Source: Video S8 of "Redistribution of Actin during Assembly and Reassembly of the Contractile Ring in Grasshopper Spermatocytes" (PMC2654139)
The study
The authors use micromanipulation, microinjected labels and live imaging in flattened primary cultures of spermatocytes from the grasshopper Melanopus femurrubrum to study how actin is redistributed in the cell during cytokinesis.

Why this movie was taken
It follows one actin filament or cable close up. It is a small cropped region (68 by 23 pixels) of a dividing cell filmed during furrow ingression, in a midplane view (the cell of Video S7). The cell was microinjected with trace amounts of two phalloidin conjugates: Alexa 488-phalloidin labels actin filaments (green), and Qdot 655-phalloidin binds sparsely along them as photostable speckles (red) that serve as reference points. The spindle is unlabelled; mitochondria can autofluoresce green. The cleavage furrow is at the left side. The white arrow was added by the authors to track two Qdots on one filament or cable. Single panel, 14 frames; no clock or scale bar is visible in the frames supplied, and the frame interval is not stated.

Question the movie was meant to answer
How does a single speckled actin filament behave near the furrow over time, in its position relative to the furrow and in the spacing of its speckles?

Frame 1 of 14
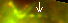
This spermatocyte is dividing, and its contractile ring is drawing the equatorial cortex inward; in other animal cells myosin acting on actin drives this, but myosin is not labelled here. Alexa 488-phalloidin brightens a curved band of actin that dips into the cell beside a darker cleft, as expected for a furrow already partly ingressed and seen in midplane. A fainter actin strand slants away from the band's far arm; it could be cortex flanking the furrow or a separate cable.

From near the base of the furrow, a thin actin filament or cable runs into the neighbouring cytoplasm, roughly in line with the furrow's deepest point. It carries two distinct Qdot-phalloidin speckles, the outer one under the arrow, and perhaps a weaker third beyond. Because the Qdots bind the actin itself, they act as fiducials: both approaching the furrow at constant spacing would mean the filament is hauled in whole, while closing spacing would suggest shortening, buckling or sliding between filaments in a cable. Myosin pulling, cortical flow or the furrow's own advance could each bring them together. Phalloidin also stabilizes filaments, though only trace amounts were injected.

At this moment the speckles lie clear of the furrow band and well separated, which sets the starting spacing. A single frame cannot yet show movement, and diffuse signal around the strand may include mitochondrial autofluorescence.

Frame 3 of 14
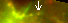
The actin filament has shifted slightly toward the furrow as a unit. Both Qdot speckles move about one original pixel in that direction, mostly between frames 1 and 2, and their spacing stays the same within error. This fits transport of an intact filament better than shortening, although a step this small needs later frames to confirm it. The outer speckle also rises slightly relative to the inner one, so the filament may be pivoting.

The furrow's actin band moves the same way by a similar amount, so the gap between it and the inner speckle has not clearly closed. Cortical flow or slight whole-cell drift could carry both. The slanted strand brightens and swings closer to the band's far arm, probably as cortex flanking the furrow is drawn in, or as a cable comes into focus.

The possible third speckle from frame 1 is no longer seen; Qdot blinking or loss of focus could hide it, so it says nothing about filament length.

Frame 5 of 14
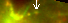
The actin filament keeps moving toward the furrow side as one piece, and its inner part now closes on the slanted actin strand. Both Qdot speckles advance about two original pixels over the two intervals, in similar steps, while the distance between them stays the same within error. That strengthens the case for an intact filament or cable being carried, with no sign of shortening or sliding between the two marks. The outer speckle's Qdot signal dims in frame 4 and recovers in frame 5 while its phalloidin signal persists, so blinking or defocus is likelier than a lost label.

The filament also pivots further: its outer end rises more than its inner end, mainly between frames 3 and 4. Flow, or a pull concentrated at the inner end, could do this.

The furrow band shifts the same way by nearly as much, so the gap to the inner speckle hardly closes. The slanted strand moves less, and the inner speckle's distance from it falls by about a third, from roughly six to four original pixels. Shared cortical flow or drift therefore still cannot be excluded, but the filament does gain on actin flanking the furrow. The band's base looks slightly deeper and more compact, consistent with modest ingression, or with a change in focus.

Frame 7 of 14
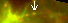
The actin filament is still being carried toward the furrow intact, and its inner speckle comes closer to the slanted strand. Both Qdot speckles advance about two more original pixels, the step from frame 5 to 6 being slightly the larger, and their spacing changes by less than half a pixel, within error. The pivot seen earlier does not continue: both speckles shift about one pixel deeper together, so the filament's angle stays about the same. The outer Qdot is weak in frame 6 but strong again in frame 7, supporting blinking or defocus over label loss.

The furrow's actin base moves the same way at least as far, so the filament does not gain on it. The actin on the cleft's near flank also shifts about two pixels that way, and a speckle farther out and off the filament's line, visible in frames 6 and 7, moves a step similar to the filament's. This favours shared cortical flow or drift over a pull on this filament alone. The strand lags a little and steepens, so the inner speckle now lies about three pixels from it; flanking cortex may be swinging in.

The band changes from an open curve to a compact wedge, probably through contraction and ingression, though refocusing could contribute. Its sudden spread in frame 6 comes with brighter phalloidin signal across the cytoplasm too, and is gone in frame 7, so it is not a burst of actin recruitment.

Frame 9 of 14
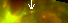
The actin filament continues toward the furrow, and now moves somewhat faster than some of its surroundings. Both Qdot speckles advance about two original pixels over the two intervals, while the furrow's actin base shifts only about one. The inner speckle therefore gains slightly on the base, mainly in frame 9. A Qdot farther out, probably the one seen in frame 7, stays nearly still, so in this interval uniform drift does not fit: it would have moved that Qdot too. A pull on the filament or flow that is stronger near the furrow are both possible.

Both speckles also move toward the cleft, bringing the inner one to about two pixels from the slanted strand, close to the limit of what can be separated here. Flanking cortex and filament are converging.

Speckle spacing holds through frame 8 and is less than half a pixel narrower in frame 9. That step is within measurement error on its own, although the value is now slightly below the starting spacing; slight buckling, tilt out of focus or sliding within a cable could each do this.

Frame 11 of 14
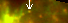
The actin filament is still carried toward the furrow intact, and its inner speckle now lies against the slanted strand. Both Qdot speckles advance about two more original pixels, and their spacing stays at its frame 9 value, which argues against rapid shortening or sliding. The filament pivots again, by about ten degrees: its inner end shifts away from the cleft while its outer end does not, perhaps because the inner end follows the ingressing furrow or is caught on the strand.

The near edge of the furrow's dense actin draws back about three pixels the same way, and the dense mass sits slightly deeper in frame 11. The inner speckle thus loses its earlier gain on it. Between the two lies less dense actin, and the filament meets the strand at a junction in the image. This could be a physical link between filament and flanking cortex, but blur could also make two separate structures appear to touch.

The separate Qdot that stayed nearly still now advances three to four pixels, faster than the filament, so a pull specific to this filament is less likely. A more distant speckle barely advances in frames 10 to 11, so uniform drift does not fit either. Regional actin flow toward the furrow probably fits best.

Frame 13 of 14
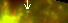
The actin filament still moves toward the furrow as one piece, but unevenly. Both Qdot speckles advance about one and a half original pixels from frame 11 to 12, then hardly move in frame 13. Their spacing and angle stay the same within error through both the step and the pause, so there is no active shortening here, although the spacing remains slightly below its starting value.

The slanted strand keeps pace with the inner speckle, which stays against it through the step and the pause. Filament and flanking actin may therefore be coupled, or simply carried by the same flow.

The furrow's dense actin appears to broaden toward the filament in frame 13, bringing its near edge two to three pixels closer to the inner speckle than in frame 11. Phalloidin signal also rises across the distant cytoplasm in that frame, so much of this may be overall brightness or focus rather than actin packing into the ring.

A distant Qdot advances about five pixels, continuing while the filament pauses, so uniform drift is again unlikely. Regional flow with local variation probably fits best; resistance near the furrow might slow the filament. The nearer separate Qdot cannot be identified confidently in frame 13.

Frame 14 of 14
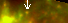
The actin filament resumes a small movement toward the furrow, still as one piece. The outer speckle advances almost one original pixel and the inner one less, while both shift about one pixel deeper into the cell, perhaps following ingression. Their spacing narrows by only about half a pixel or less, near the measurement error.

The near edge of the furrow's dense actin draws back about three pixels from its frame 13 position as the cytoplasmic signal also falls back, so the broadening in frame 13 did not last. The slanted strand becomes diffuse around the inner speckle, through loss of focus or loosening of that actin. The distant Qdot still moves furrow-ward, but toward the cell edge rather than deeper, again unlike uniform drift.

Over the movie, the filament travels roughly eleven to twelve original pixels furrow-ward while its speckle spacing falls by only about a tenth. This supports transport of a largely intact filament or cable, probably in regional actin flow; slight shortening, sliding or tilt may be superimposed. The inner speckle closes on the strand flanking the furrow, but its entry into the dense ring is not seen, and myosin's role is not tested here.

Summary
This spermatocyte is cleaving. In other dividing cells, myosin-driven flow compresses and aligns cortical actin at the equator (C. elegans, PMC5117871), although contractile rings there can also assemble when long-range flow is greatly reduced (PMC7546906). Here Alexa 488-phalloidin reports the furrow's actin, and Qdot-phalloidin marks fixed points on one filament or cable beside it.

In frame 1 the furrow actin is an open curve, with two speckles clear of its base and about six original pixels from a slanted actin strand flanking the furrow. Through frames 1 to 12 both speckles move furrow-ward in small, similar steps; they pause around frame 13 and resume in frame 14, travelling about 11 to 12 original pixels. The filament also pivots, and its inner speckle closes on the strand, lying against it from about frame 9. The furrow base becomes a compact, bright mass by frame 9 and lies deeper by frame 14, consistent with ingression and actin gathering, although focus may contribute. The base moves about as far as the filament. Early on, actin on the cleft's opposite flank moves with them, so some shared displacement is likely. After frame 8 that flank nearly stops while the filament continues, and other Qdots move at differing rates, so uniform drift alone does not fit. Regional flow around an advancing furrow probably fits best.

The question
The movie answers partly. The two speckles move together in the furrow's direction (frames 1, 5, 9, 11, 14), as expected for a filament or cable carried largely intact. Their spacing averages about 7.5 pixels in frames 1 to 5, 7.2 in frames 6 to 8 and 6.9 from frame 9 onward. This is a small, gradual decrease of about a tenth, larger than the measurement error when frames are pooled but not in any single step. Slight shortening, buckling or sliding could cause it; a tilt of about 25 degrees out of focus would also be enough.

Approach depends on the reference. The filament reaches the strand flanking the furrow, but does not close on the dense base, which itself shifts; that gap is about the same in frames 1 and 14. Entry into the ring is not seen.

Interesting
First, the filament pivots by roughly 20 to 25 degrees between frames 1 and 14, mostly in frames 3 to 4 and 9 to 11. Its inner end may be tethered, or flow may vary along its length. I am fairly confident of the rotation, not the cause. Tracking many doubly speckled filaments, with and without the myosin inhibitor blebbistatin, would test this.

Second, separate Qdots move at different rates: one stalls in frames 7 to 9 and advances by frame 11. Cortical flow may be uneven, or some Qdots may mark other layers or be unbound. Confidence is moderate to low, because identities are uncertain between frames. Faster three-dimensional tracking with unconjugated Qdots as controls would help.

Third, the inner speckle meets the slanted strand by about frames 9 to 10, and the two then move and pause together until the strand becomes diffuse in frame 14. Crosslinking could couple the filament to cortex beside the furrow; this is a guess, as blur or shared flow could mimic it. Super-resolution imaging and cutting the junction by laser or microneedle would test it.

